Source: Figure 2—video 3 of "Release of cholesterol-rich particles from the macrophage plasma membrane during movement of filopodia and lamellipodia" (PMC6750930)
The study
The authors combine live-cell imaging with electron microscopy and other methods to ask how macrophages come to leave particles of about 30 nm, already known from earlier work, on the surface around them. These particles are not expected to be resolved in a light-microscope movie.

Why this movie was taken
It belongs to a set of six comparing vehicle (DMSO), latrunculin A and blebbistatin. Here, mouse peritoneal macrophages on a glass-bottom dish are in medium with latrunculin A (5 µM), which depolymerises actin. Single panel, label 'Latrunculin A', greyscale transmitted-light-type image, with no fluorescent marker described. Two cells are in view in the first and last frames. The legend gives one image every 5 min for 18 h; the file has about 126 distinct frames, fewer than that implies, so the exact time per frame is unsure. No clock or scale bar is seen in those two frames. Whether the drug was added before or after the cells attached is not stated for this movie.

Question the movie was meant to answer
How do the shape, edges and position of macrophages behave over time in latrunculin A?

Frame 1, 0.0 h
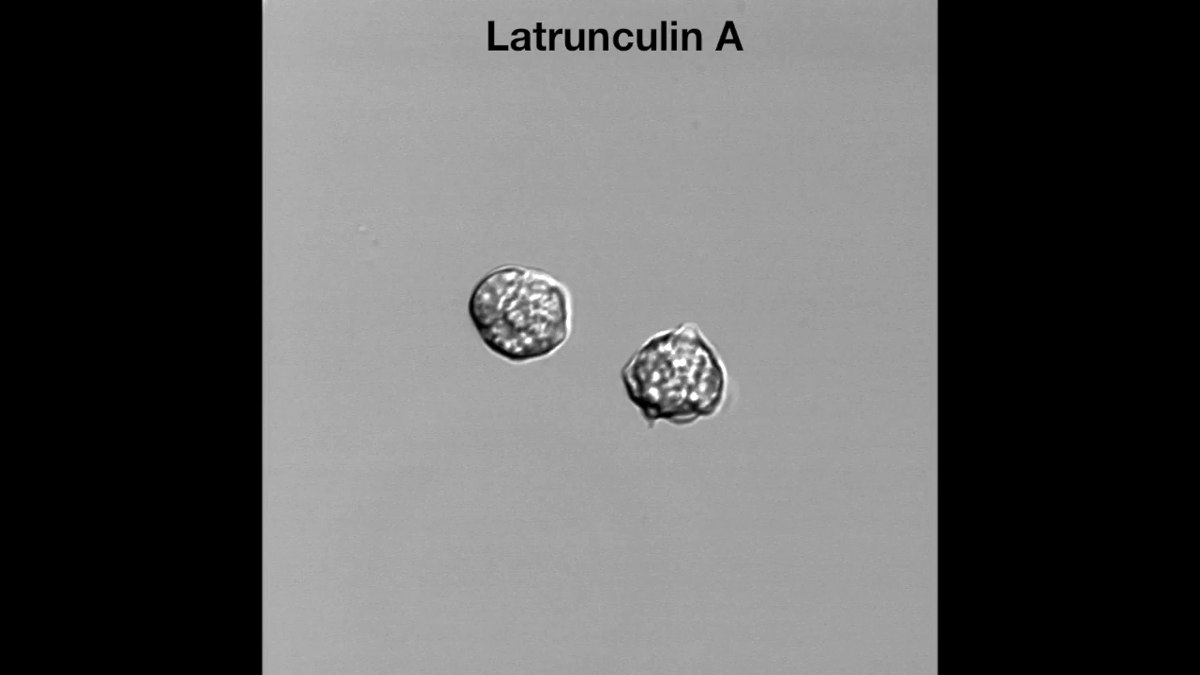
These are two mouse peritoneal macrophages on glass, professional phagocytes that normally attach through integrins, flatten and crawl. In untreated macrophages, Arp2/3-branched actin pushes out lamellipodia and ruffles, bundled actin supports filopodia and podosomes, and myosin II pulls on the network so that trailing edges retract. The roughly 30 nm particles that macrophages leave behind could be released as these edges advance and withdraw, but they are too small to see here. Latrunculin A binds actin monomers and keeps them from joining filaments, so existing filaments are lost as they turn over. The experiment therefore asks what shape, edge activity and movement remain without new actin assembly.

Both cells are compact and largely rounded, their cytoplasm packed with granules and probably vesicles, and neither has a broad, flat lamella. One has a nearly smooth outline. Its neighbour is more angular, with a blunt peak, a short spike and a thin flap of membrane at its margin, which may be leftover protrusions or attachment points, or weak blebs. The poor spreading fits actin loss, but cells that had not yet spread when the drug arrived would look similar, and one frame cannot show whether these edges are moving.

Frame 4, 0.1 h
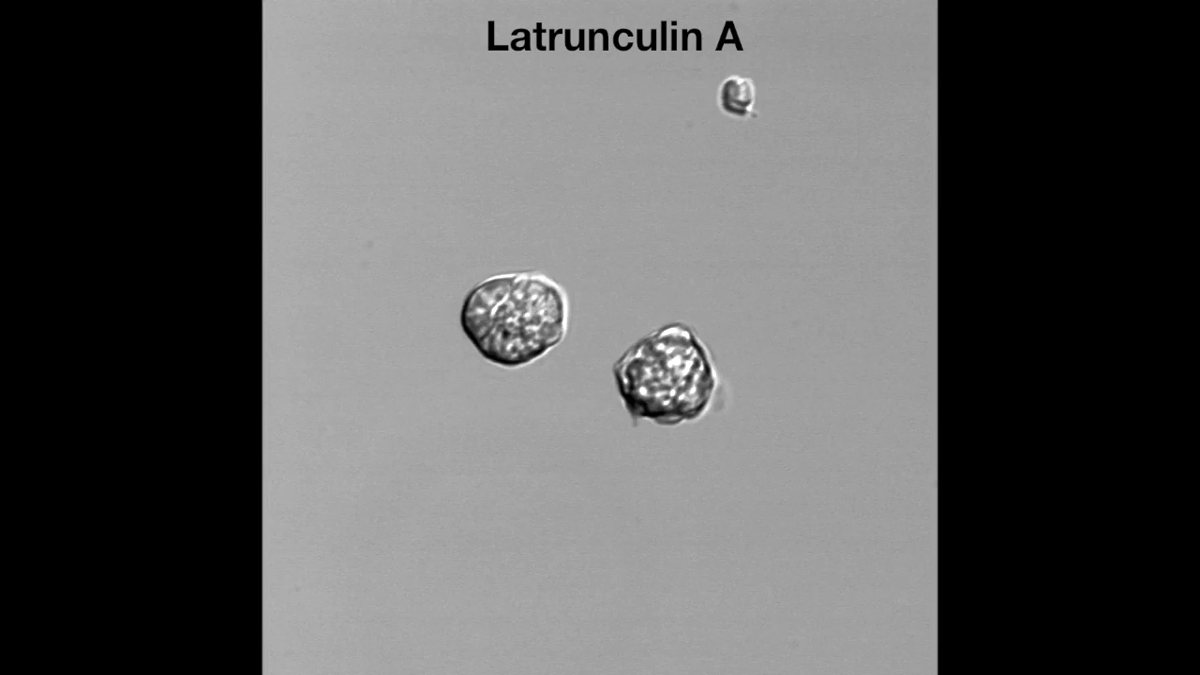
The two macrophages stay compact, but their surfaces and contents are not frozen. The smoother cell has become slightly broader, with a flattened edge and a shallow notch facing its neighbour. The neighbour's blunt peak has spread into a rounded, clear-rimmed cap. Such caps could be weak blebs, where membrane bulges over a poorly supported cortex, or slow relaxation of leftover protrusions. Neither cell extends a broad lamella, as expected if Arp2/3-driven assembly is blocked. The neighbour's short spike and faint marginal veil persist, possibly as remaining attachments to the glass.

The granules have rearranged in both cells, probably through microtubule-based transport or passive mixing, though slight cell rotation or refocusing could contribute. Both cells shift the same way along with background specks, so most of that displacement is not crawling.

A small body, about a third of a macrophage's diameter, appears well away from both cells and most likely drifted in; it could be a small cell or a cell fragment.

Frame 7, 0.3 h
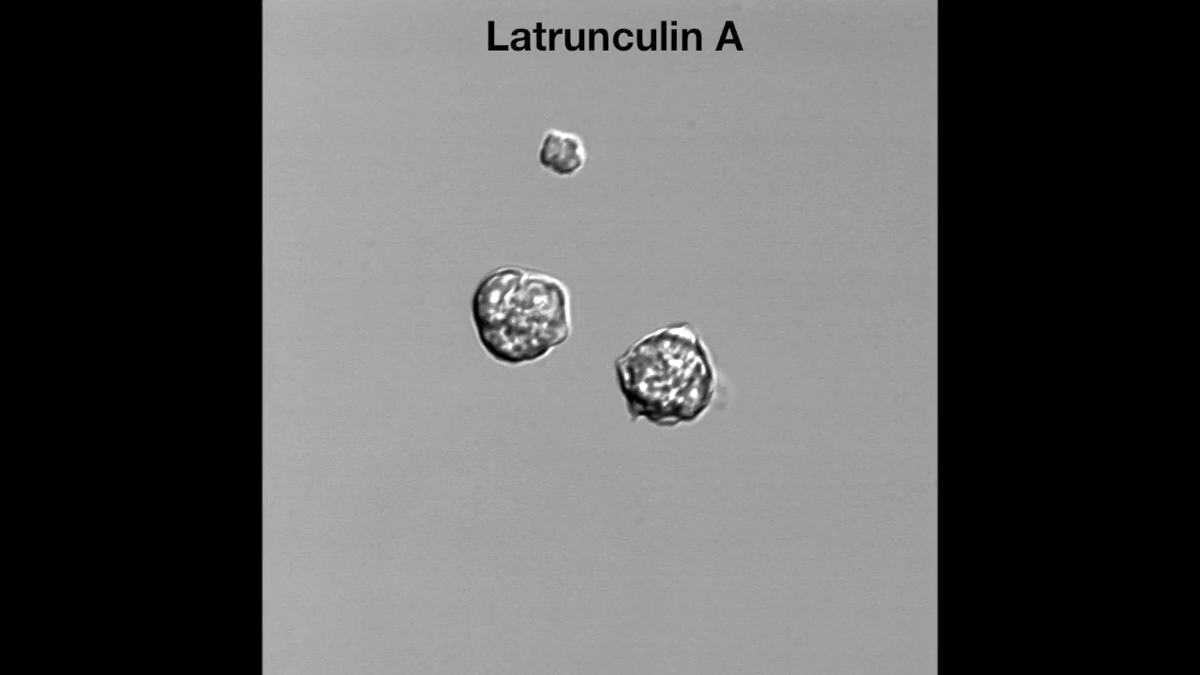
The smoother macrophage rounds back up: the side facing away from its neighbour draws in while the opposite side holds, so the broadening seen earlier was temporary and not the start of spreading. The cell stays roughly where it was. Residual cortical tension or a slight rotation could produce this without new actin assembly. A cleft now indents its upper margin beside a rounded lobe, and the low bulge facing the neighbour stands out more, consistent with slow, weak blebbing over a thinned cortex. Large vesicle-like bodies have come into view beneath the cleft, through transport, rolling or a focus change.

The neighbour is nearly static. Its clear cap has narrowed to a blunt point, while its spike and faint veil persist, supporting their role as anchorage.

The small body, if the same one, has travelled nearly two macrophage diameters and now looks lobed. It is probably loose and tumbling in the medium, whereas the macrophages' steadiness suggests they remain attached.

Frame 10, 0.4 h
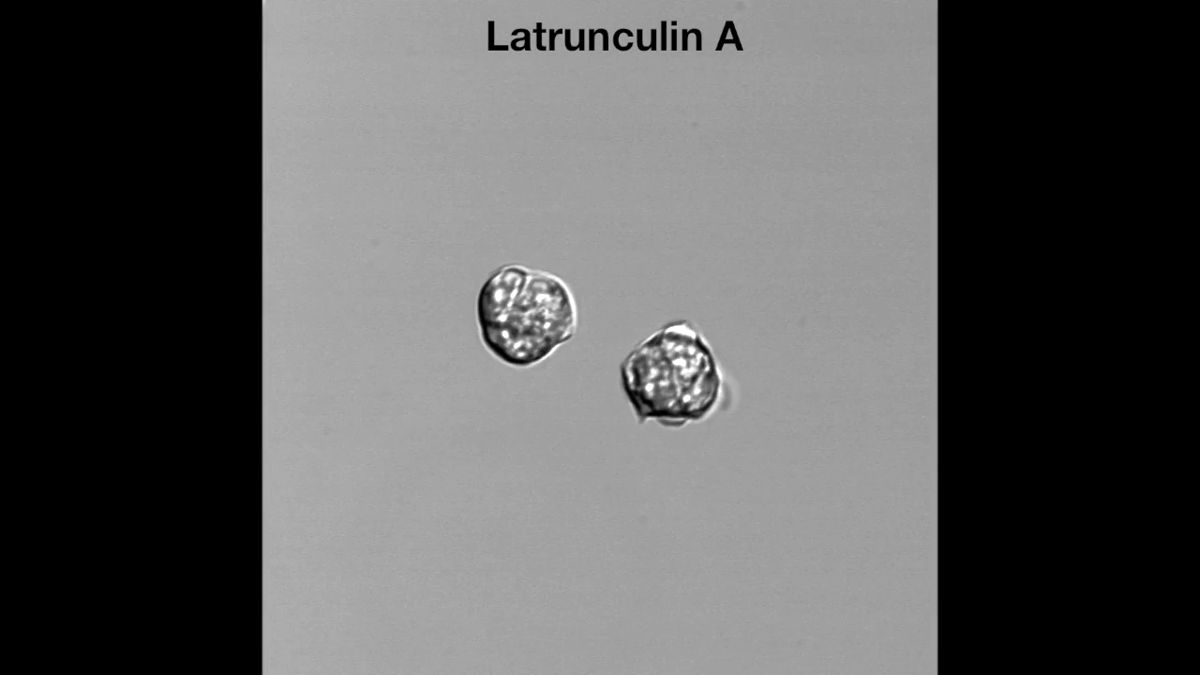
The macrophages keep remodelling their surfaces locally without spreading or crawling. Both shift slightly along with the background specks, so they hold their places on the glass.

In the smoother cell, the cleft beside the upper lobe now runs inward as a long, narrow line. It may be a deepening membrane fold or a boundary between vesicles, perhaps brought into view by rolling or focus. The side facing the neighbour has rounded out, and its low bulge has shrunk to a small pointed lip, so this bulge was short-lived.

The neighbour's clear cap has broadened again. Its lower margin has straightened, with a granule-free bulge protruding beyond it. Clear, reversible bulges fit weak blebbing over a patchy cortex better than Arp2/3-driven ruffling, though no actin is labelled here. The spike and veil persist. Granules are rearranged in both cells, so the interior remains mobile.

The small body has left the field, supporting the view that it was unattached.

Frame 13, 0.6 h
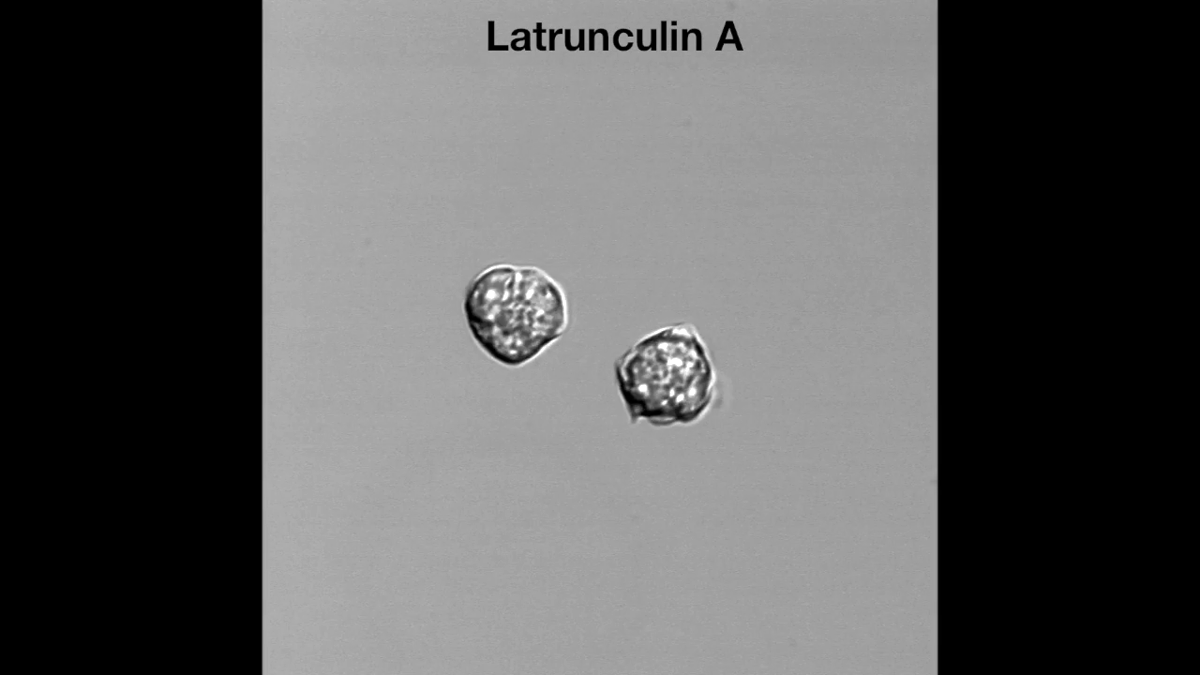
The macrophages continue to reshape their margins without spreading or travelling. Most of their displacement again matches the background specks, and the neighbour's spike keeps its place relative to them, supporting the idea that it is an anchor.

In the smoother cell, the separate upper lobe has merged into the outline and the long cleft has shortened to a small line at the margin. That makes a lasting split unlikely, and a shallow fold that relaxed or rolled out of focus more likely. This cell bulges slightly on the side away from its neighbour and tapers below, while the small lip has blunted to a corner.

In the neighbour, granules now lie closer to the peak, and the clear cap has shrunk and leans away from the other cell. The lower bulge has flattened. Refilling and flattening fit slow, reversible blebs, perhaps driven by residual cortical tension and internal pressure. The veil is fainter, through withdrawal or focus. Granules have rearranged in both cells, so mobility inside persists.

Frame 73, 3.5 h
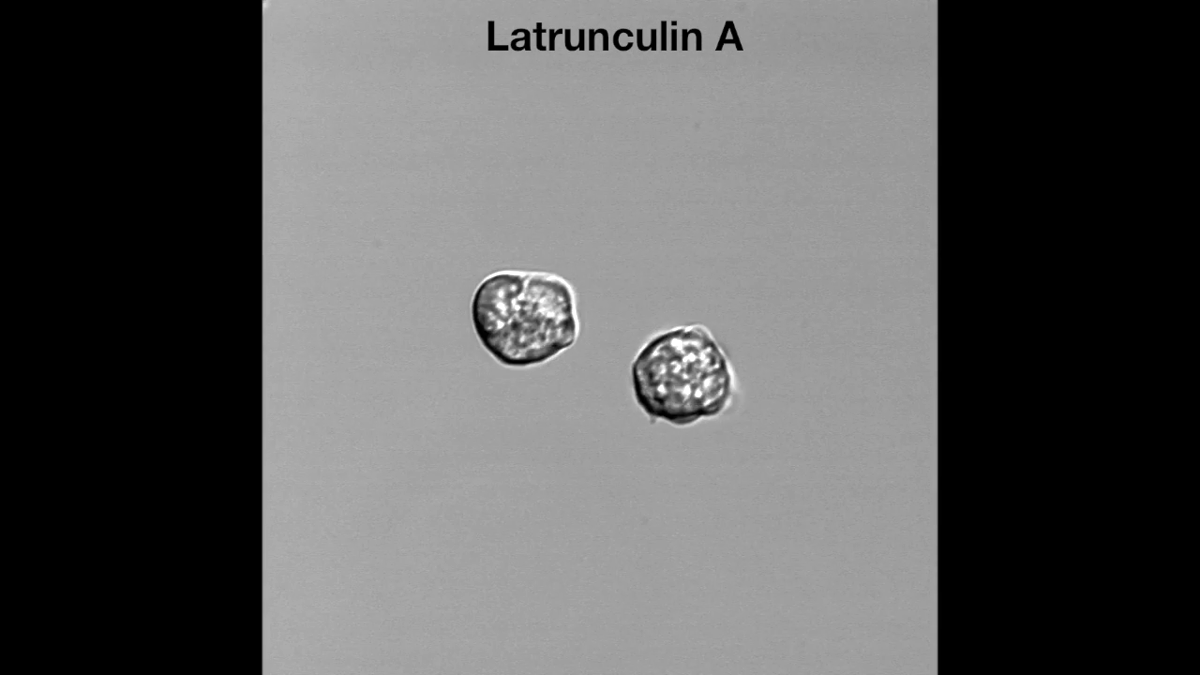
Almost three hours on, the macrophages are still compact and have neither formed a lamella nor crawled, so the poor spreading is not a brief state. This fits loss of Arp2/3-driven protrusion, although no actin is labelled. Their margins keep fluctuating. The smoother cell stays put relative to the background specks. Its upper crease, now a short hooked notch, keeps deepening and relaxing at the same site, and its lip facing the neighbour has returned. Recurrence in one place favours a persistent fold or locally weak cortex over the cell simply rolling.

The neighbour has become rounder, mainly in one step: at about 1.7–2.0 h its pointed corner facing the other cell pulled in by roughly a tenth of a cell diameter within a few images and did not return. Some edge retraction is therefore still possible, through residual tension or release of a local attachment. Its spike is smaller, while its peak still swells and shrinks as a clear cap. The cell has shifted by less than a tenth of its diameter relative to the specks, and the spike slightly more. This weakens the earlier reading of the spike as a fixed anchor; it may be a slowly shortening remnant. The faint veil on the far flank comes and goes in visibility but stays at the same site.

Granules keep rearranging in both cells. Small bodies drifted through without visible capture, but without clear contact either, so they do not test phagocytosis.

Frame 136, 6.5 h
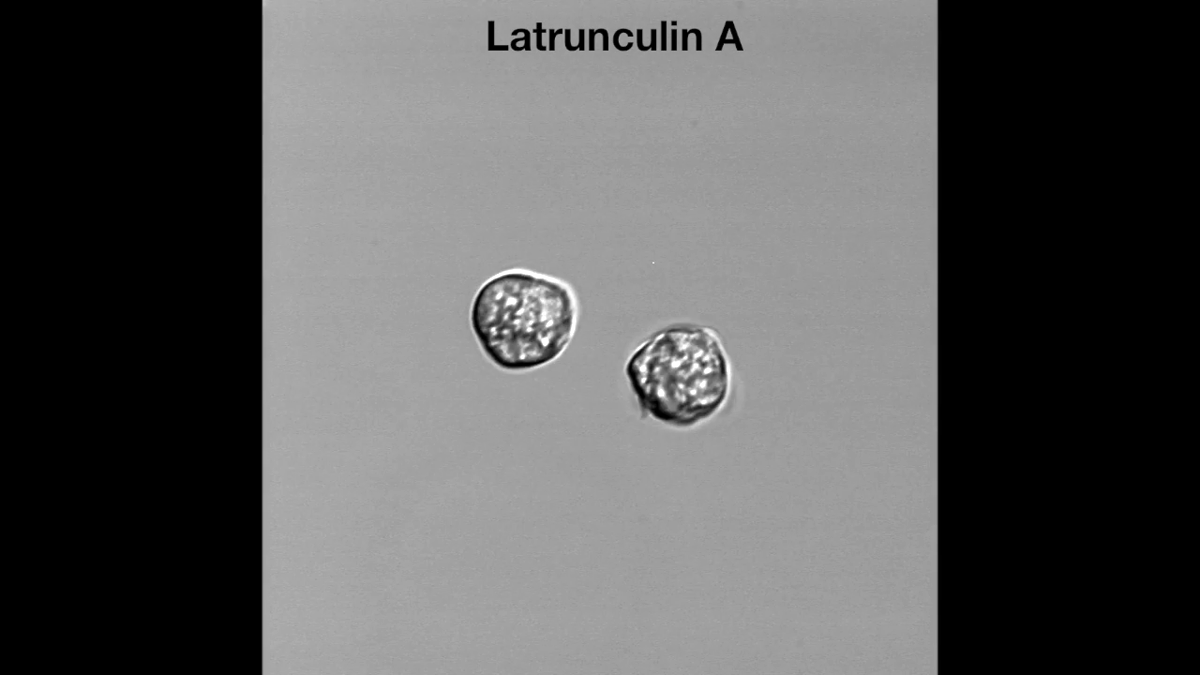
The macrophages are still compact and attached after three more hours, with no lamella and no net crawling. Relative to the background specks, the smoother cell stays within a few percent of its diameter and the neighbour moves little more.

The neighbour is nevertheless gaining a faint, granule-free rim. The outer edge of its membrane now lies about 4–6% of a cell diameter further out than at 3.5 h on several flanks, while the granular body has hardly widened. The far-flank veil seen earlier is part of this rim. Thin membrane may be creeping over the glass, too slowly to resemble a lamellipodium, though what drives it is not visible.

The smoother cell has become rounder: its notch and its lip facing the neighbour are now gone from the outline. The crease had still shown as a faint line at the same site shortly before, so it has become shallower and may return. Relaxation towards a sphere is expected when a weakened cortex cannot hold local folds, but focus can hide a shallow crease.

The neighbour's clear cap has flattened while a blunt corner has grown toward the other cell within the last half hour or so, probably another slow bulge. Its small spike persists and looks longer now, which argues against my reading of a steadily shortening remnant. Granules keep rearranging in both cells, so the interior remains mobile.

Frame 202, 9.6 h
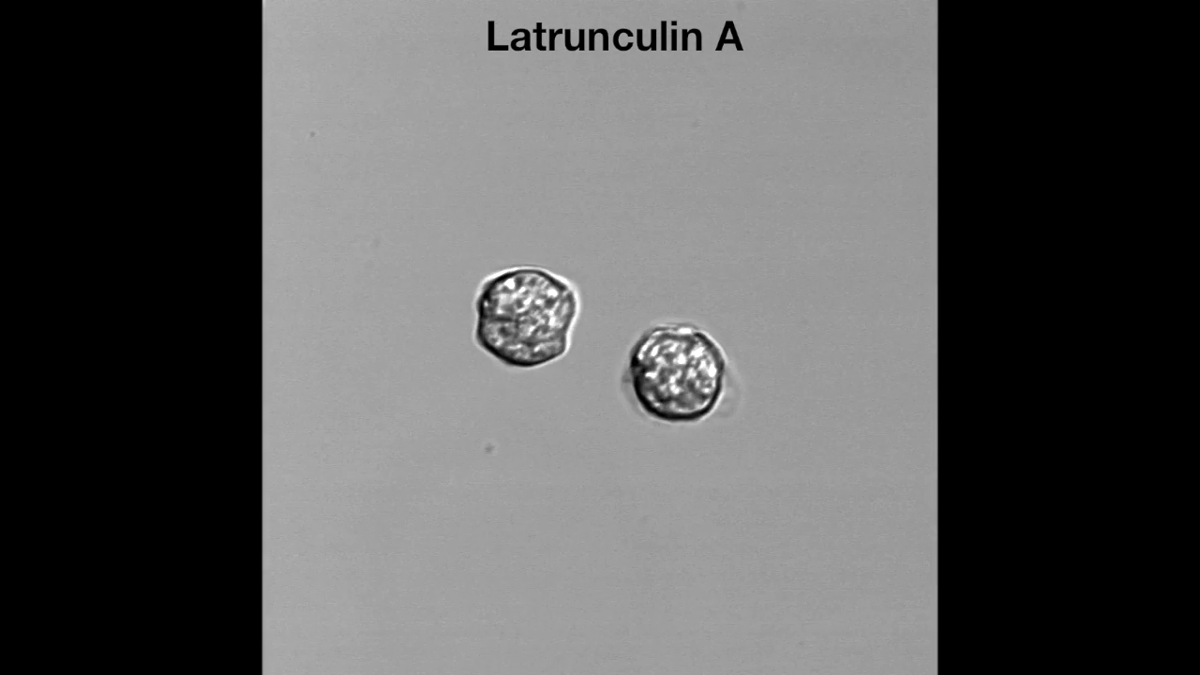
The macrophages still form no lamella and do not crawl, but the neighbour's thin membrane rim has become distinct. From about 7 to 8 h a granule-free loop stood out on the flank facing away from the other cell, at the site of the early veil, and it remains there, fainter, at 9.6 h. A narrower rim now shows on the opposite and upper flanks too, a few percent of a cell diameter further out than three hours ago. Persistence at one site for hours fits thin membrane on the glass better than short-lived blebs, though adhesion is not labelled and focus affects visibility. Both cell bodies have stayed within about five percent of a diameter of their places relative to the background specks.

The bodies have exchanged shapes. The formerly smoother cell is lobed again, indented on the flank facing its neighbour and on the opposite flank, where a line runs inward. This probably reflects folding of an unevenly supported cortex, with bulges between the folds. Division is unlikely, since the indentations are shallow and shifting. The relaxation towards a sphere I described earlier was therefore reversible, and the folds are not confined to the original upper site, which weakens the case for one fixed weak spot.

The neighbour's body is now nearly circular, having lost its blunt corner and distinct spike. Granules continue to rearrange in both cells.

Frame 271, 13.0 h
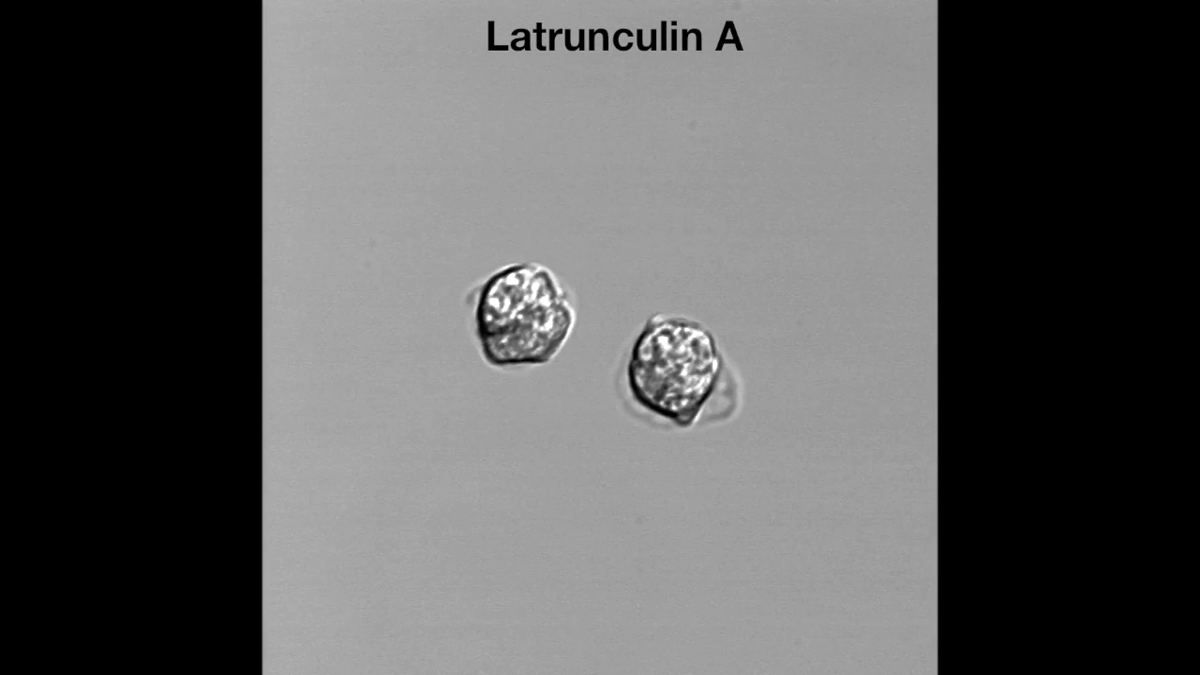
The macrophages still form no lamella and do not crawl, but the neighbour's thin, granule-free rim is now fully exposed because its cell body has drawn away from it. On the flank facing away from the other cell, the outer edge of the loop has advanced by only about 3% of a cell diameter since 9.6 h. The body edge beside it has withdrawn by nearly a tenth of a diameter, mostly since about 11.5 h. That leaves a clear compartment a quarter to a third of a diameter wide, with a fainter rim around the lower and opposite flanks. A margin that holds, and even creeps outward, while the body retreats suggests membrane held to the glass. A bleb that cannot retract remains possible: in other cells, retraction takes a minute or two and is thought to need a cortex that reforms under the membrane (PMC4632591). Focus may sharpen the loop.

The neighbour's circular outline was temporary: its lower margin became squared and creased, then drew into a point within the last few minutes. The other cell has a flattened base, a corner toward its neighbour and a faint new flap on its far flank. Granules keep rearranging in both, so neither interior has become static.

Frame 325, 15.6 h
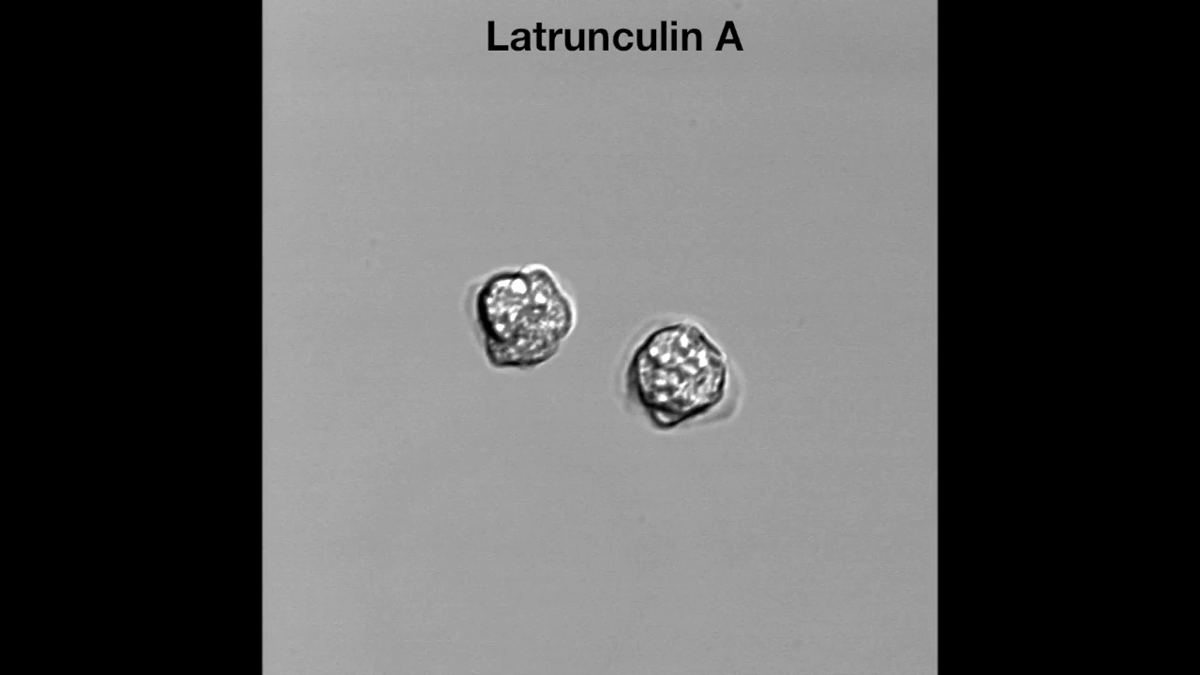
The macrophages remain compact, without a lamella or net crawling, yet the thin membrane around the neighbour now behaves like an anchored skirt. Its outer rim, including the far-flank loop, has kept its place to within about 3% of a cell diameter for over two hours. The cell body meanwhile swung back toward the loop by about a tenth of a diameter, within the first hour, narrowing the clear space. That strengthens the reading of membrane held to the glass over a freely inflated bleb; adhesion is not labelled, so this is still inference. The neighbour's lower point has become a blunt, creased corner.

The other macrophage's faint flap has become a longer veil along its far flank. Its outer edge moved out by several percent of a diameter up to about 14.7 h and then stopped, so this cell may be gaining a similar skirt. Its upper notch has reopened at the original site, with a second indentation low on the far flank. Small clear blebs recently appeared at its top and gave way to a peak, then a rounded lobe, consistent with weak cortical support. Granules keep rearranging in both cells; the neighbour's look coarser, through vesicle swelling or just focus.

